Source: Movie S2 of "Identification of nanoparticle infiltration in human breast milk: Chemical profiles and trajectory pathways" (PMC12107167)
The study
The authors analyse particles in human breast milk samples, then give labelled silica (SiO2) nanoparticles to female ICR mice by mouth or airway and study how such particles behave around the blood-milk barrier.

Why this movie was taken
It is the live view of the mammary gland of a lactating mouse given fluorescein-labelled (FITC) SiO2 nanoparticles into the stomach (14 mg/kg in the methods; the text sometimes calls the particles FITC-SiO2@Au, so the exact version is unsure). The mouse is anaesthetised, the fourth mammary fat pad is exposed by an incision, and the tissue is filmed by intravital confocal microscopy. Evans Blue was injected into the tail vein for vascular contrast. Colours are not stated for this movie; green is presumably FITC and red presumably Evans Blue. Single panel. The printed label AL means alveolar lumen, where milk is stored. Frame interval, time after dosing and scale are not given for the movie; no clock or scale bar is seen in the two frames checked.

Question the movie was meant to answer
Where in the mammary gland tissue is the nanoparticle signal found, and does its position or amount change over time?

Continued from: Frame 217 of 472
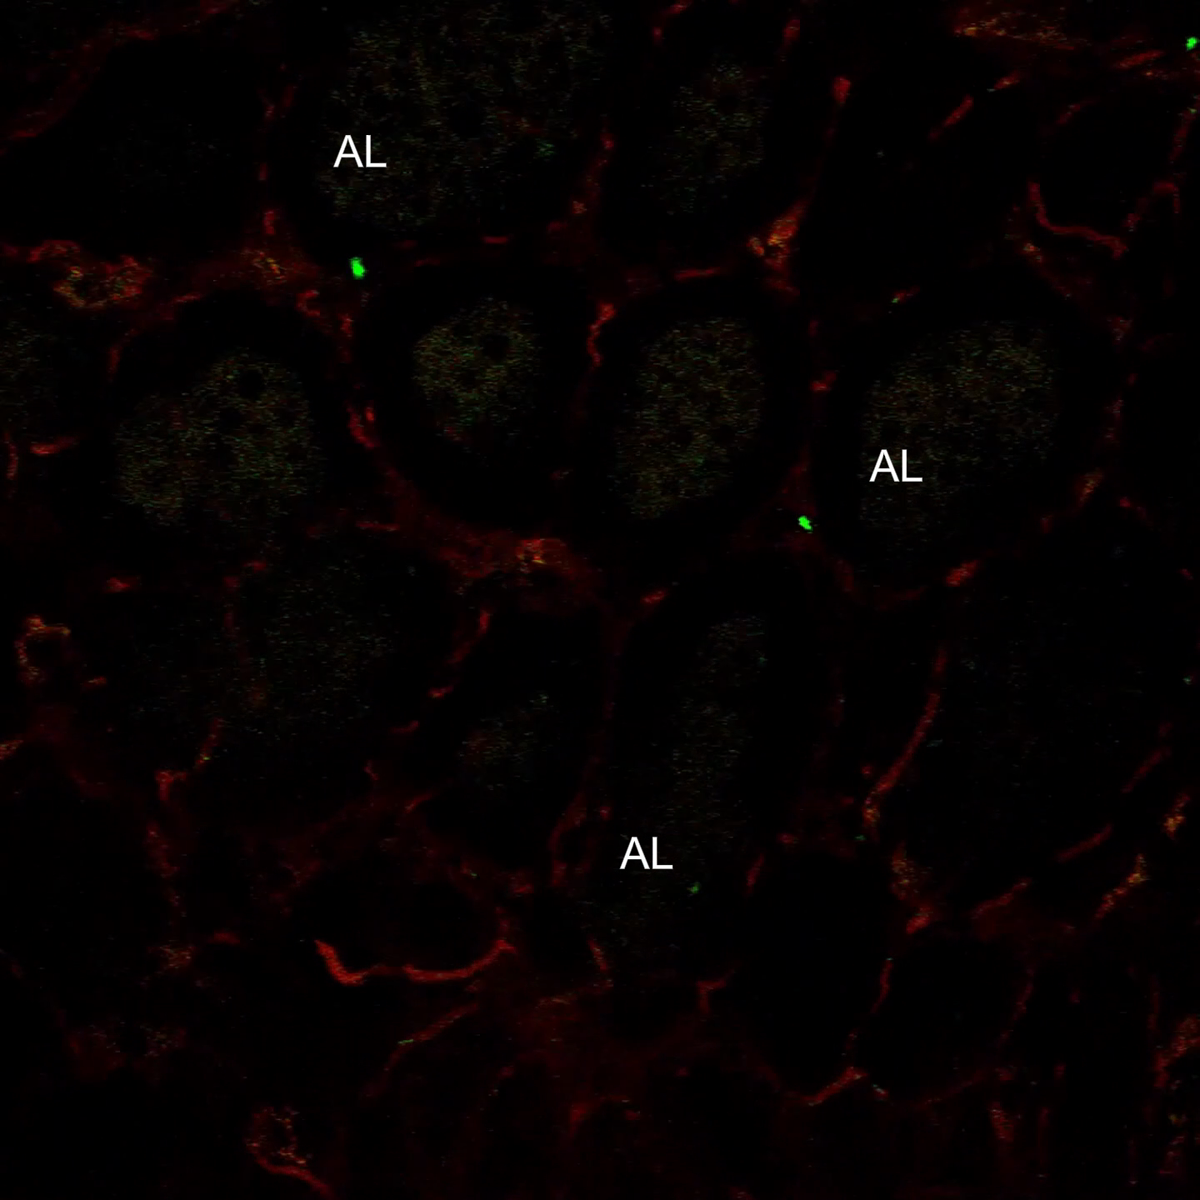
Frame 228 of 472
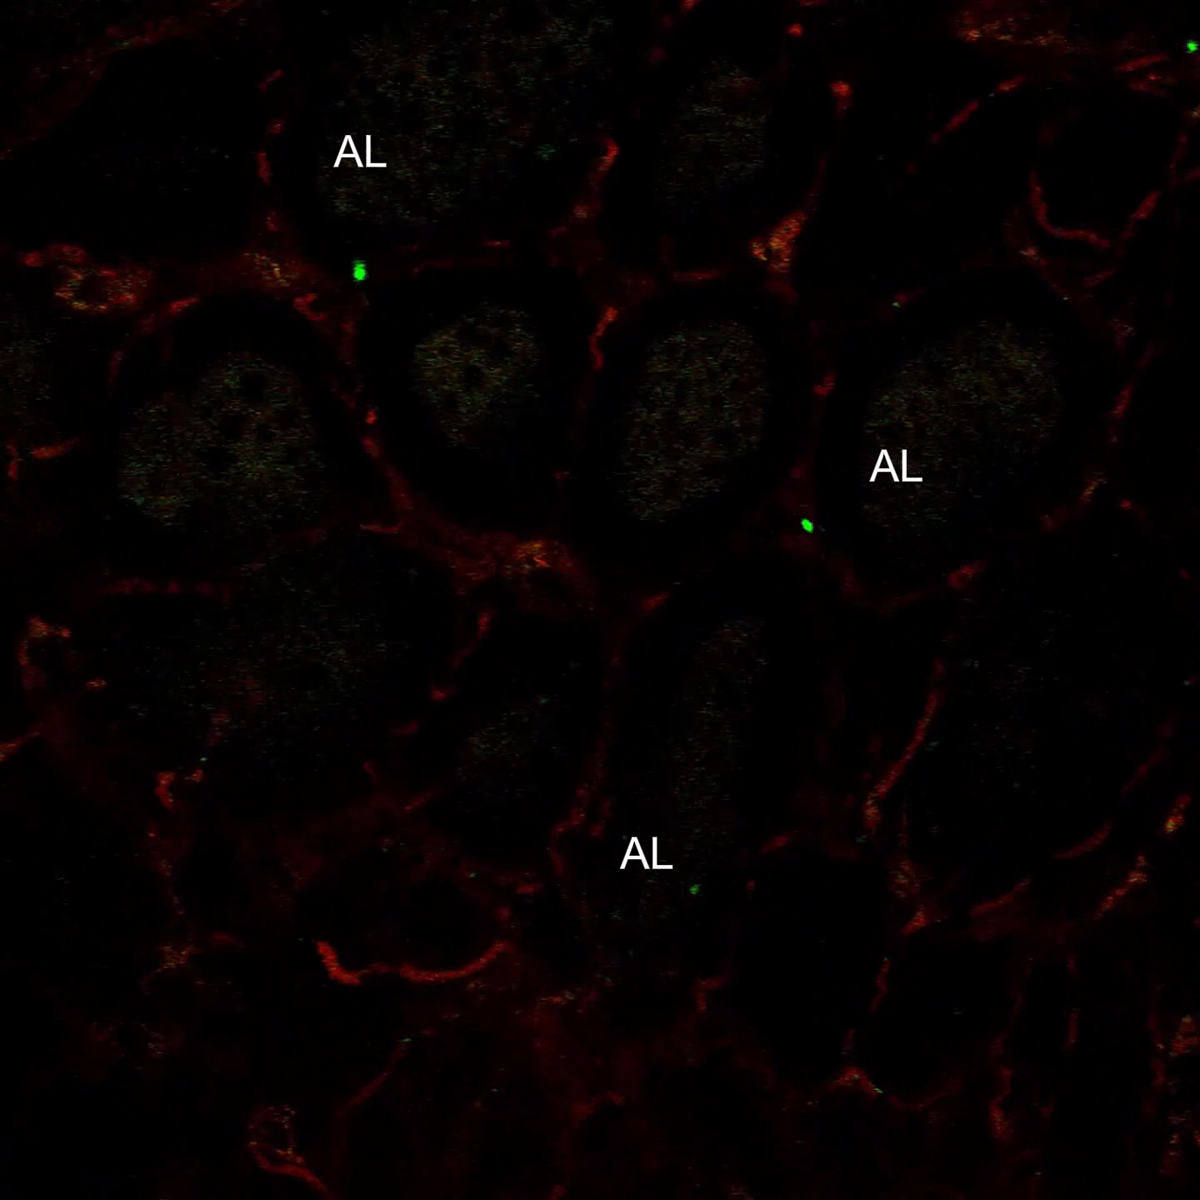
The gland completes another swing through depth, and its particles stay put. Milk brightens in both channels over several frames, then dims in one step as the tissue shifts. Even at its brightest, the milk stays about a third dimmer than at the same point of earlier swings while the clusters remain as bright, so the section now probably sits at a lastingly different depth. At the brightest point, the lowest-lumen speck is faint and the two large left-hand lumens almost merge; afterwards the speck is clear again and an Evans Blue strand lies between those lumens. This repeat strengthens overlap in depth as the reason they seem to join. Both large FITC clusters stay beside the same septa and the uppermost-lumen patch is present at both ends, with no sustained entry into milk.

The curved capillary stays almost continuous throughout, with the same thin, faint neck seen before. Its persistence through the swing favours a fixed narrowing or a bend partly outside the section over a blood cell that came and went. Left of the lowest labelled alveolus, a short Evans Blue segment lengthens briefly and is lost; passing cells or depth could cause that.

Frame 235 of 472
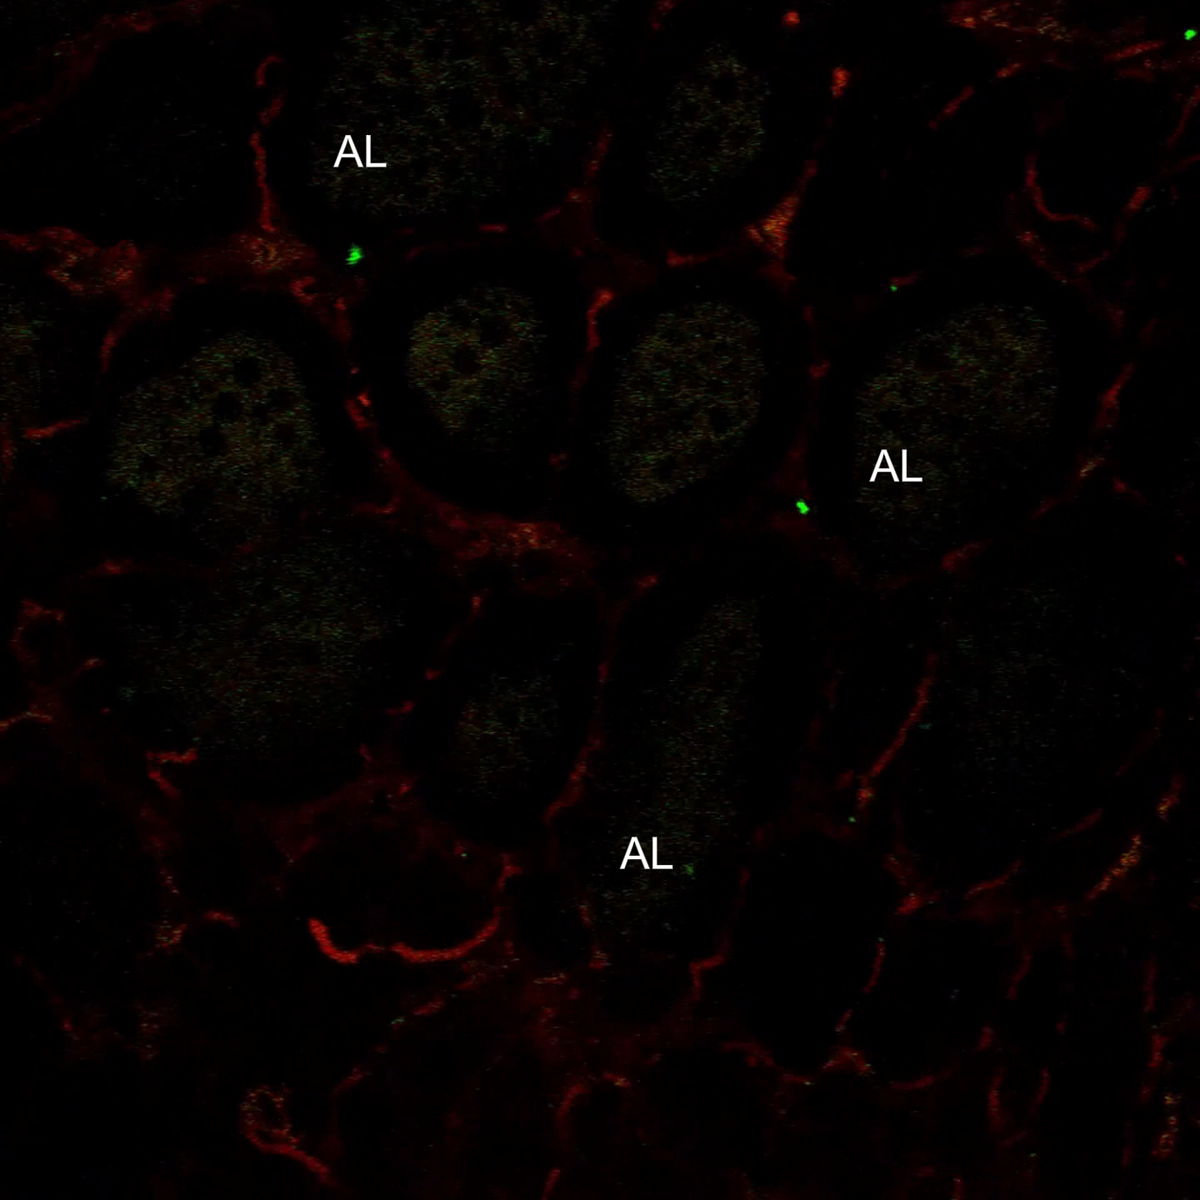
The gland swings again to a depth that exposes more milk, and its particles stay in the tissue. After a small back-and-forth, alveoli and capillaries drift together over the last few frames while milk brightens in both channels and fat-globule voids sharpen. Both large FITC clusters travel with their septa but become more irregular, the lower one two-lobed, and the lowest-lumen speck dims. The strand between the two large left-hand lumens mostly disappears as they nearly merge, again supporting overlap in depth. No particle entry into milk is seen.

Left of the uppermost labelled alveolus, broken Evans Blue segments join into a long, nearly continuous capillary late in this drift. Plasma filling behind blood cells could do this, but the simultaneous depth change may suffice.

The curved capillary's neck varies slightly in contrast but stays at the same point, again as a fixed narrowing or bend would.

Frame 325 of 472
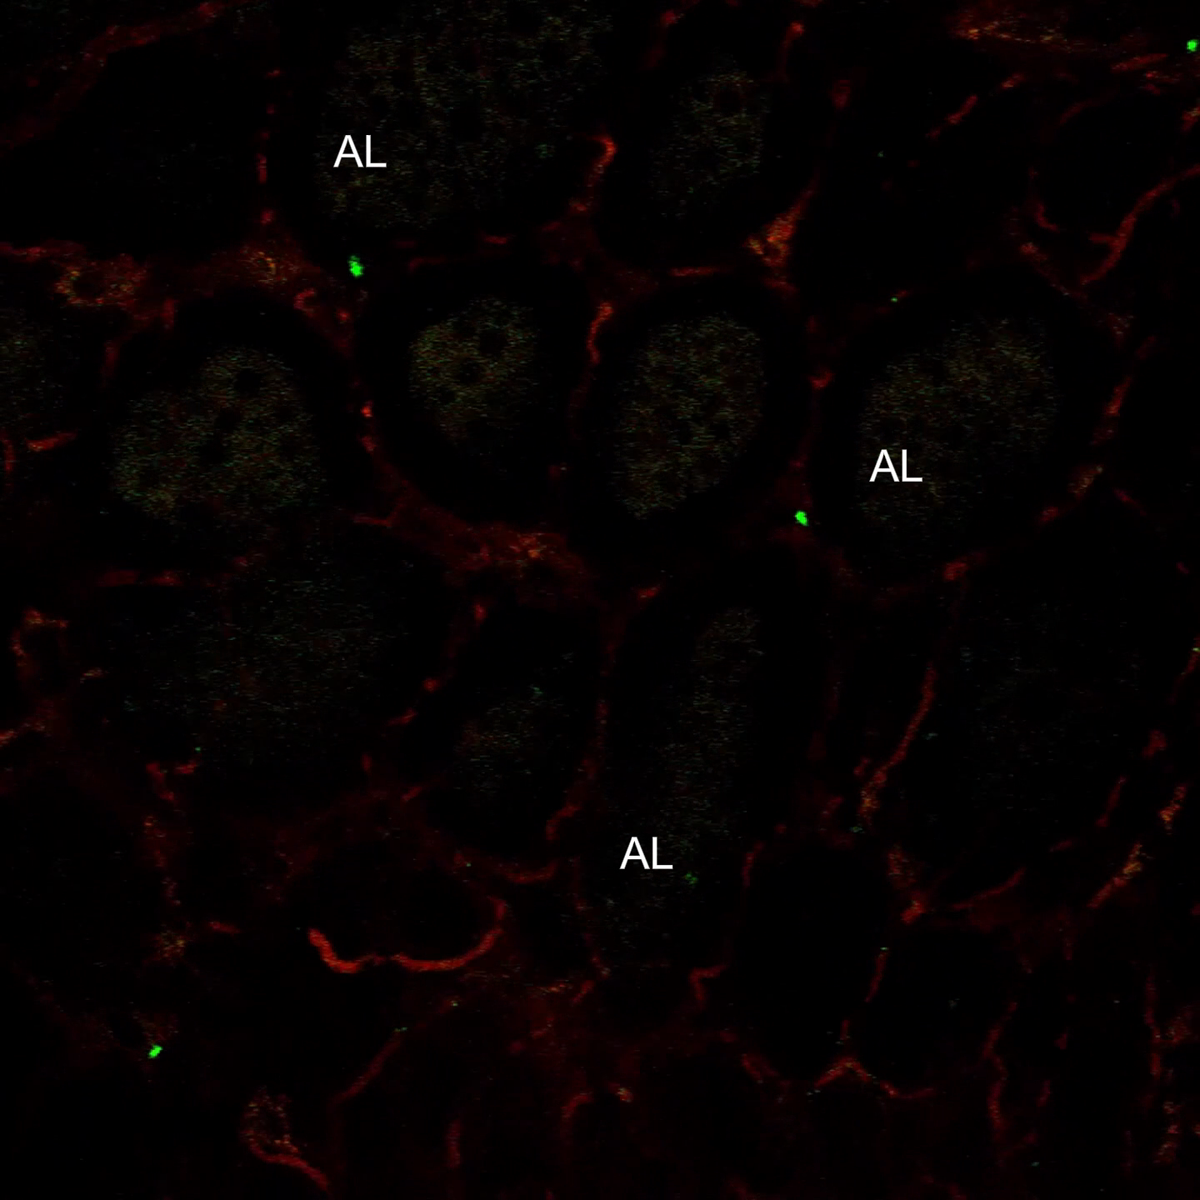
The gland receives a particle deposit, and its arrival is visible. A compact, bright FITC cluster enters from tissue beyond the view, below the curved capillary, and follows a curved path through a region where no Evans Blue-filled vessel shows. It covers a little more than a large lumen's width in about fifteen frames, slowing as it goes, then settles beside a faint, grainy stromal patch. From then on it moves only with the surrounding tissue, through several motion cycles.

Depth change cannot carry a cluster along such a path, so this is transport. It was probably ridden or engulfed by a moving leukocyte, or carried slowly in a small vessel lying outside the section or filled with little dye, perhaps a lymphatic. In the study's companion blood-vessel movie, an FITC spot travels on the edge of an unlabelled cell creeping along the wall, which supports cell carriage. In mouse tumours, neutrophils have been seen to take up injected particles and carry them out of vessels (PMC10674452). The carrier is not visible here.

Both older clusters, the lowest-lumen speck and the uppermost-lumen patch remain. The milk shows no lasting FITC rise, so this is arrival in tissue, not demonstrated crossing of the epithelium.

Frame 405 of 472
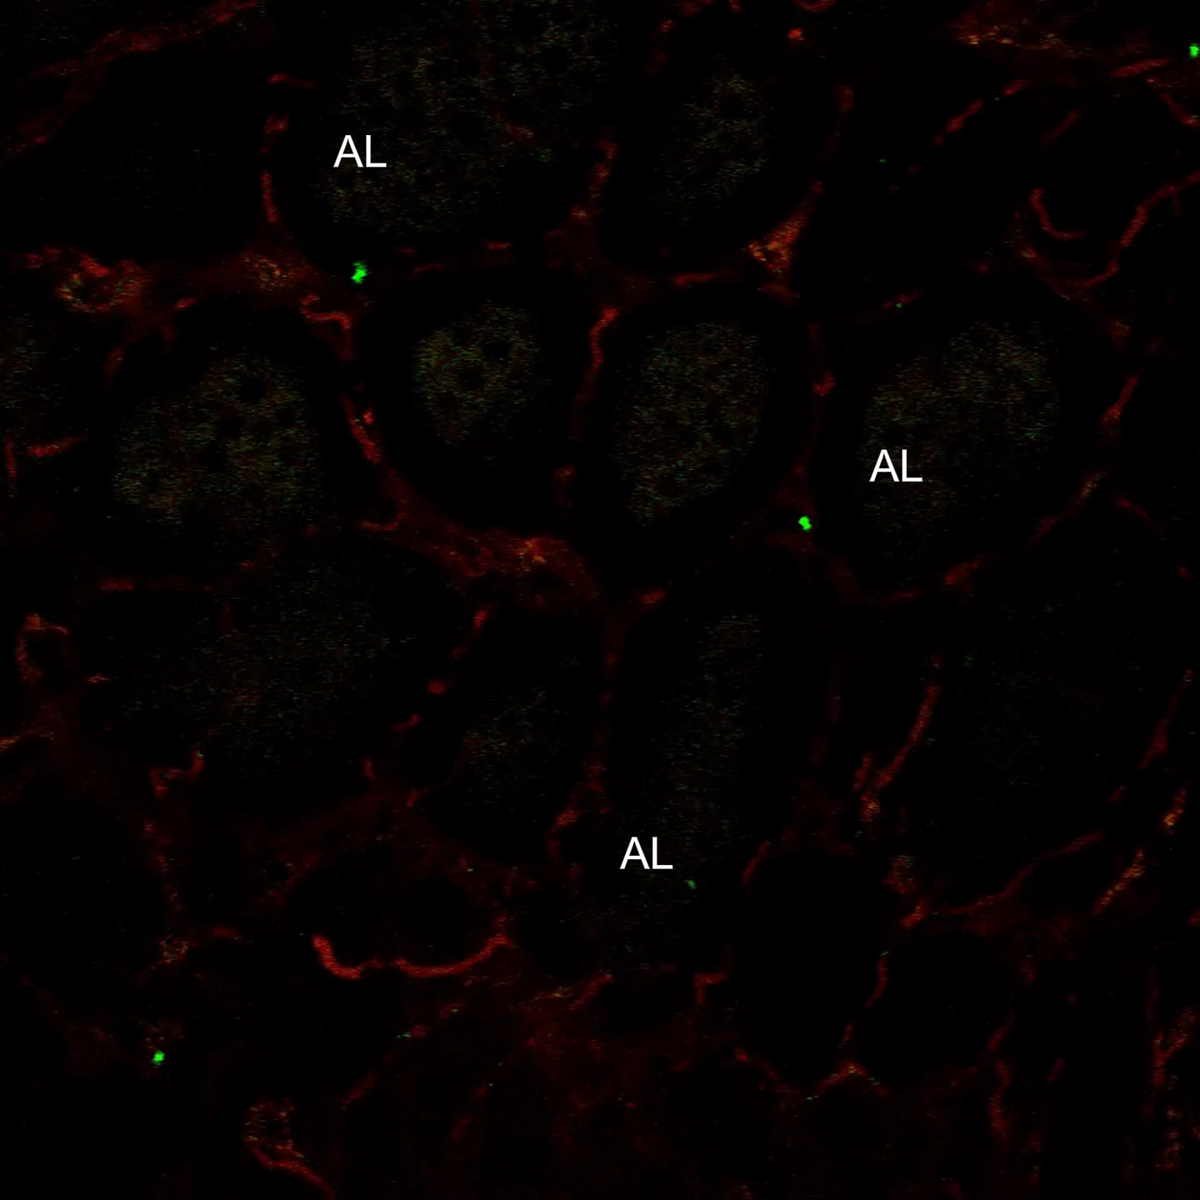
The gland has kept its newest particle deposit, and a second, much smaller FITC speck briefly follows the same route toward it. This speck enters from beyond the view below the deposit and takes nearly the same curved course over about four frames, then is lost before reaching it. Two bodies on one path suggest a shared conduit, such as a small vessel or lymphatic outside the section, or a track used by migrating cells; neither is resolved.

The cluster below and left of the curved capillary persists beside the same grainy stromal patch and moves almost exactly as far as the two older clusters. This extends the case for lodging, or for a carrier cell that has stopped. No further large deposit is evident, so delivery here is sporadic.

The lowest-lumen speck remains, the uppermost-lumen patch is faint but present, and milk FITC shows no lasting rise. Evans Blue now fills longer stretches left of the uppermost labelled alveolus and in the hook below the upper cluster; blood flow or depth could explain either. The curved capillary's neck recurs throughout the motion, favouring a fixed narrowing or bend over a stalled blood cell.

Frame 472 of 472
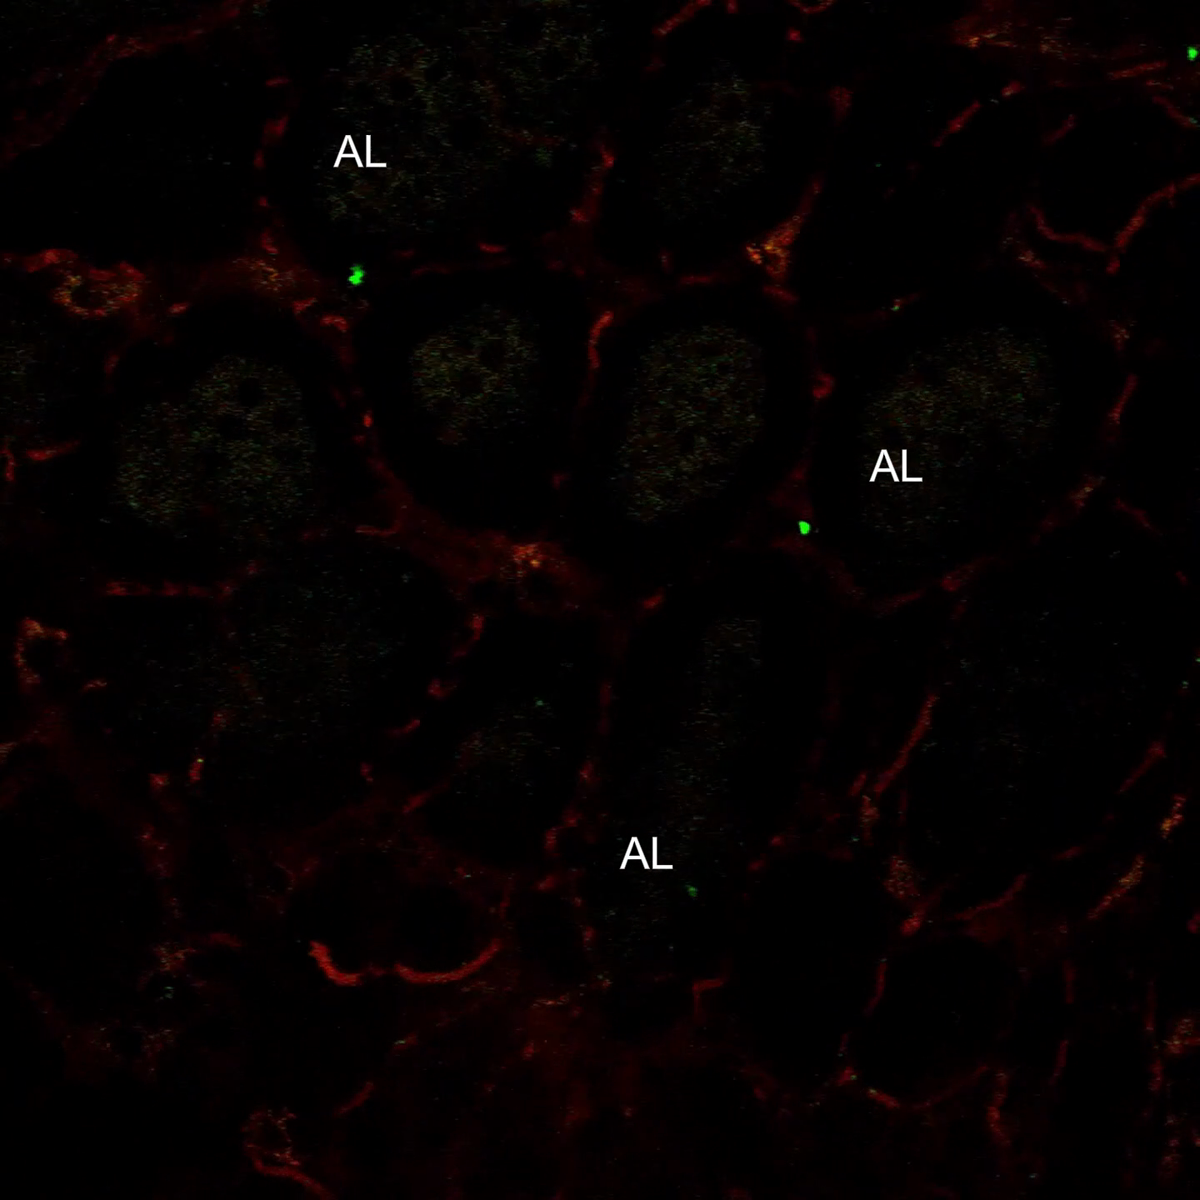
The gland's newest particle deposit moves off, so tissue holding here can be temporary. After staying put through about sixteen motion cycles, most of the FITC cluster moves in steps along the septum toward another grainy stromal patch, travelling several times its own width against the tissue. It also splits: a small fragment stays behind near the old site while the main body leaves. The deposit was therefore at least two bodies, or one that broke.

Both pieces then dim sharply as the tissue swings back to its near depth. A faint granular signal remains along the new course, and the film ends before the section returns to the depth where the moving pieces were bright. They may have left or only gone out of focus, but the old site is no longer bright at a depth where the cluster used to be. A carrier cell resuming movement, or release within a small vessel, could do this; uptake by a fixed stromal cell now fits less well.

Both older clusters and the lowest-lumen speck remain. Milk brightens and dims in both channels with the motion, so the film ends showing particles reaching and leaving a tissue site, but no demonstrated crossing into milk.

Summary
The lactating gland holds milk in alveoli, separated from blood by secretory epithelium, interstitium and capillary walls. Particles given by mouth must probably reach it by blood and cross these layers to enter milk. From frame 1 to 472, two large FITC clusters stay at alveolar margins beside the same septa, moving only with the tissue, so they are probably lodged or taken up. Other particle bodies travel. Between frames 46 and 133 a small speck moves along the septal capillary beside the lowest labelled alveolus, then crosses that alveolus's outline nearly to the opposite septum. At frame 257 a bright cluster enters the view, travels a curved path and settles by about 279; a smaller speck follows its route at 348 to 351. The cluster splits and moves off from 463. The alveoli stay full, and Evans Blue shows no clear leakage into milk.

Early images are held on screen for several frames each, so that stretch is not calmer tissue: the motion takes about ten images per swing throughout. If each swing is one breath, the film covers about 27 breaths, a short test of retention. Frame 217 cuts a swing short and leaves the section at a new depth, where milk looks about a third dimmer. Depth explains most changes in milk glow and some in vessel continuity.

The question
The movie answers this partly. The strongest FITC signal lies at alveolar margins and in septa. A faint speck at the lowest labelled lumen and a patch in the uppermost one recur, but could lie in epithelium or milk. Position and amount do change locally: particle bodies arrive, cross the view, pause and move off, while the two older clusters remain. Milk FITC shows no lasting rise, and its glow follows depth in both channels. Crossing into milk is not demonstrated, nor excluded, without a clock, depth series or undosed control.

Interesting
First, the travelling bodies move slowly and in similar steps. In the companion blood-vessel movie, an FITC spot rides on the edge of an unlabelled cell creeping along the wall, so leukocytes may carry particles here too. I am sure these bodies move independently of the tissue, but unsure how. Time-stamped depth stacks with far-red leukocyte, blood and lymphatic endothelial labels would separate carriage from slow flow.

Second, a speck passing over a lumen (frames 123 to 129) can look like a particle in milk, yet it travelled from one side to the other, probably in a capillary or cell over the alveolar face. Single images of signal over a lumen are therefore weak evidence of transfer. The fixed lumen-associated signals could still be particles in epithelium, or a few that reached milk before filming. Labelling epithelial membranes, undosed controls and electron microscopy with silicon mapping would test this. Other particles can cross: after intravenous dosing, small titanium dioxide particles passed from mouse dams to pups, with damage to the barrier (PMC4388820).

Third, grainy septal patches, some surrounding a dark centre, glow in both channels from frame 1, and the late cluster stops beside one. They may be macrophages with autofluorescent granules or internalised Evans Blue-albumin. In lactating mice, macrophages lie against the alveolar basal cells (PMC8564477), and one population also enters milk (PMC10307629), so cells could carry particles across. I am moderately confident the patches are cells, less so of type. Imaging before dye and dosing, then macrophage labelling and depletion, could test this.

